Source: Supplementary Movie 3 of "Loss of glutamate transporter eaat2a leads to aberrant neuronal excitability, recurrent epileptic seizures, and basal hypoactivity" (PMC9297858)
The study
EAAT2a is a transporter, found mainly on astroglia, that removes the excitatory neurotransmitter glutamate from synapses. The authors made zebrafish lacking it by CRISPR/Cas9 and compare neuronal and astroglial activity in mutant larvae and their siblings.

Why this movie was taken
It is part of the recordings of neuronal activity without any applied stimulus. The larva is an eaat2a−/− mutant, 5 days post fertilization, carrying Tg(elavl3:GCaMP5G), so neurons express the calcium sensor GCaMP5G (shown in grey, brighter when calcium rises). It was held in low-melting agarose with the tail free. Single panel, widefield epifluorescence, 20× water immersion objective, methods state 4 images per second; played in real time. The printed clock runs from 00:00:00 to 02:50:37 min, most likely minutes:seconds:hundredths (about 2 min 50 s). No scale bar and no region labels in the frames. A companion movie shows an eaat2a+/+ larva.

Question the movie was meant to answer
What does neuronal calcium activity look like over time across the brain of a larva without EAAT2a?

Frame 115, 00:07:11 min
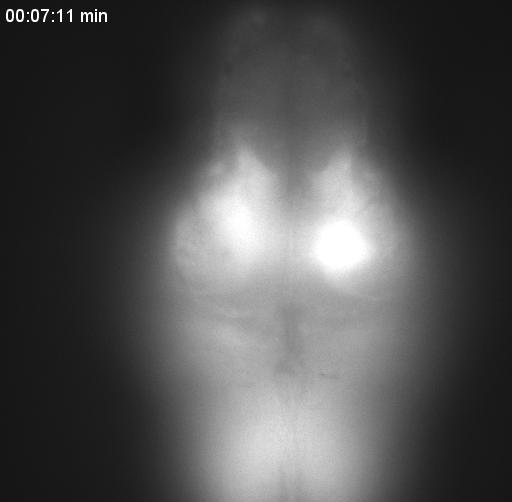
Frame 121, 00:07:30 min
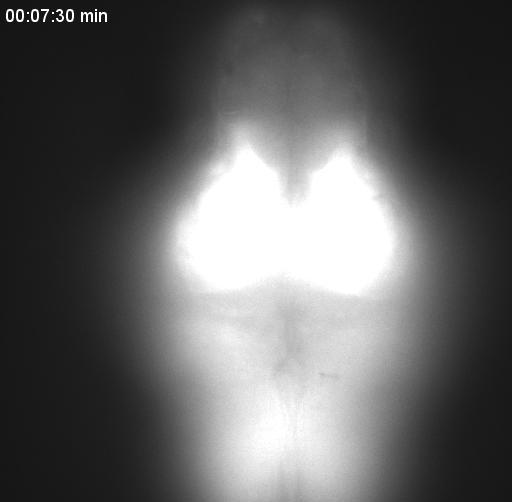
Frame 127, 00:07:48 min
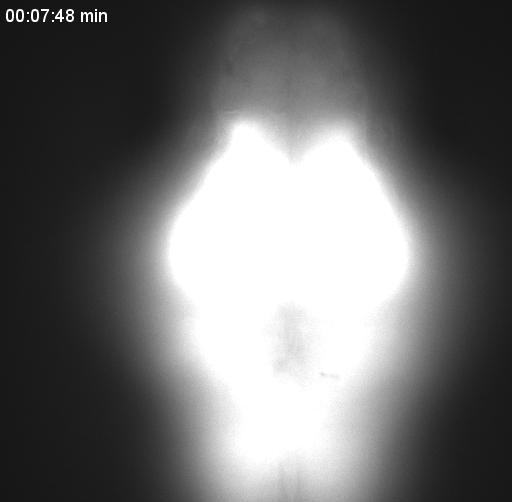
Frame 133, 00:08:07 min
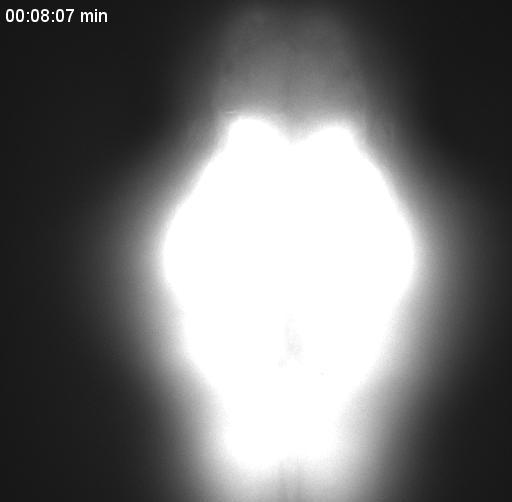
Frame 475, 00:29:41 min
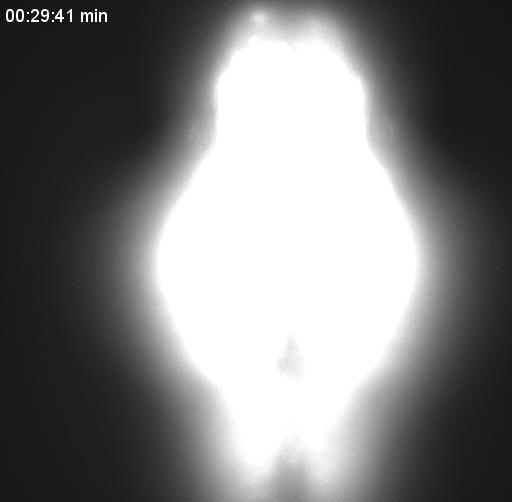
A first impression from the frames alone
The forebrain ignites late, as a rear-to-front wave, while the hindbrain is already fading. Seen: after about 20 s of midbrain-hindbrain discharge, the telencephalon is still mostly unsaturated at 24 s. It is nearly filled by 29 s, and the front lobes follow by about 34 s. Over the same period the rear hindbrain retreats from its widest extent near 15 s. The discharge therefore seems to shift forward rather than simply grow. Established: axonal conduction is far faster than this. Inference: forebrain inhibition may have been worn down by sustained input, or a slow potassium/glutamate-dependent wave, possibly a spreading depolarization, may have crossed the forebrain. Loss of astroglial uptake would plausibly favour either. A hindbrain or brainstem brake on the forebrain that lifts as the hindbrain fades is a third possibility.

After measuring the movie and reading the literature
A seizure crosses the forebrain late and slowly
In the one filmed seizure of one fish lacking a glutamate-removing transporter, the midbrain and hindbrain flare almost together, and about 20 seconds later, while they are already dimming, the forebrain lights up from back to front within about four seconds.

This is one spontaneous seizure in one larva lacking EAAT2a, the main astroglial glutamate transporter. The cause of its pattern cannot be tested here: there is no voltage, potassium or glutamate recording of this event, and no second neuronal seizure movie.

The first reader's observation holds. Most of the brain is clipped at white from about 8 s, so I used the unclipped forebrain and the never-clipped glow around the brain. Midbrain and hindbrain rise almost together at 7.5 s. The forebrain then shows only a small, scatter-like step. From 13 to 26 s it brightens slowly. The white edge creeps forward in this period, but the map looks like the earlier step, so this is not a proven front; the light does come from the forebrain or its rear border. Ignition follows: 27.5-27.8 s in the rear telencephalon, 28.1-28.4 s further forward, and a distinct second step in the paired front lobes near 31 s. By then hindbrain and midbrain glow has fallen to about 0.6-0.8 of peak. A mixture of all rear light, fitted up to 25 s, predicts almost no change at these two steps, against 47-82 grey levels seen. Scattered light is thus excluded as the cause.

The glow also shows a second surge at 10-14 s. It moves in order along the rear hindbrain and into the forebrain border, on both sides. I first read this as one wave from the hindbrain. A further test weakened that: the surge is poorly separated at its supposed origin, and the right midbrain has its own early pocket. The mutant glial movie also has another order, with the hindbrain last.

The late forebrain is the authors' own result: mean delay 13 s in 12 mutants, with a trace of nearly this shape in Fig 4e. PTZ-treated larvae show a slow telencephalon too, so loss of EAAT2a is not needed for it. What I did not find in print is the order within the forebrain, its ignition during decline elsewhere, and the second surge, each seen in one seizure.

Gradual failure of forebrain inhibition is slightly favoured over a spreading depolarization. Slow fronts, large slow voltage deflections and multifocal spreading depolarization in rat generalized seizures support the latter; the 0.1 Hz high-pass recording, fast telencephalic crossing and long wait do not. A lifted hindbrain brake is unlikely. One useful caution: the half-maximum used in the paper falls at 17 s here, ten seconds before ignition.

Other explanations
(a) Spreading depolarization or another glutamate/potassium wave, 35%. For: rear-hindbrain speed of tens of um/s; spreading depolarization runs 3-9 mm/min, i.e. 50-150 um/s (PMC13607438); mouse cortex shows a 421 then a 68 um/s wave (PMC10809036); paper shows about -20 mV slow telencephalic deflections and larger glutamate surges than PTZ. Against: LFP band-passed 0.1-1000 Hz, so no DC shift; early pockets in more than one place; telencephalic lag of 0.6-0.9 s is quick for a slow wave; the 13 s wait at the border is not typical of steady propagation. Multifocal initiation within 20-40 s of seizure onset (rats) would fit the several pockets.
(b) Hindbrain brake that lifts, 8%: the ramp starts at about 13 s while the rear hindbrain is still rising, and nothing abrupt occurs there at 27 s.
(c) Scatter/clipping alone, under 3%: test failed for both late steps, though scatter explains most of the 7.5 s forebrain step.
(d) Focus/motion, under 4%: drift <0.5 px, symmetric. (e) Slow sensor alone, under 3%: two separate steps 3 s apart. (f) Terminal anoxia, under 3%: signal recovers by 170 s; larvae without blood flow were excluded.

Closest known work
Nearest: PMC9297858 (source, opened): late forebrain recruitment itself, 12 mutants. PMC6707163 (opened passages): PTZ larvae, telencephalon recruited 'always with a significant delay'; no within-forebrain order in passages read. PMC5583756 (opened passages): calcium wave hindbrain to midbrain to telencephalon after cardiac arrest in HuC:GCaMP5 larvae; same order, but terminal. PMC10809036 (opened passages): mouse seizure front 421 um/s, later terminal wave 68 um/s. PMC13607438 (opened passages): generalized seizures in rats start spreading depolarization at many sites within 20-40 s. PMC6424556 (opened passages): PTZ larvae spread anterior to posterior, opposite. PMC10445687: search abstract only. Left as new: the fine order (telencephalon, then front lobes about 3 s later), ignition during hindbrain and midbrain decline, and the ordered second surge, all in one seizure.

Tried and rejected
Saturation edge as a front before 26 s: rejected (r=0.92 with the scatter-like step). A single brain-wide wave from the hindbrain, my first reading: narrowed, because the surge is poorly separated at its supposed origin and the right midbrain has a second early pocket; overall forward fit was only r=0.81-0.86. Far halo: smears timing (y=130 right 13.4 s near, 10.9 s far). Fig 4e as this same larva: not established (385% vs 305-319%). Glial movie as repeat: opposite order. Searches for zebrafish spreading depression and GLT-1 loss: nothing matching.

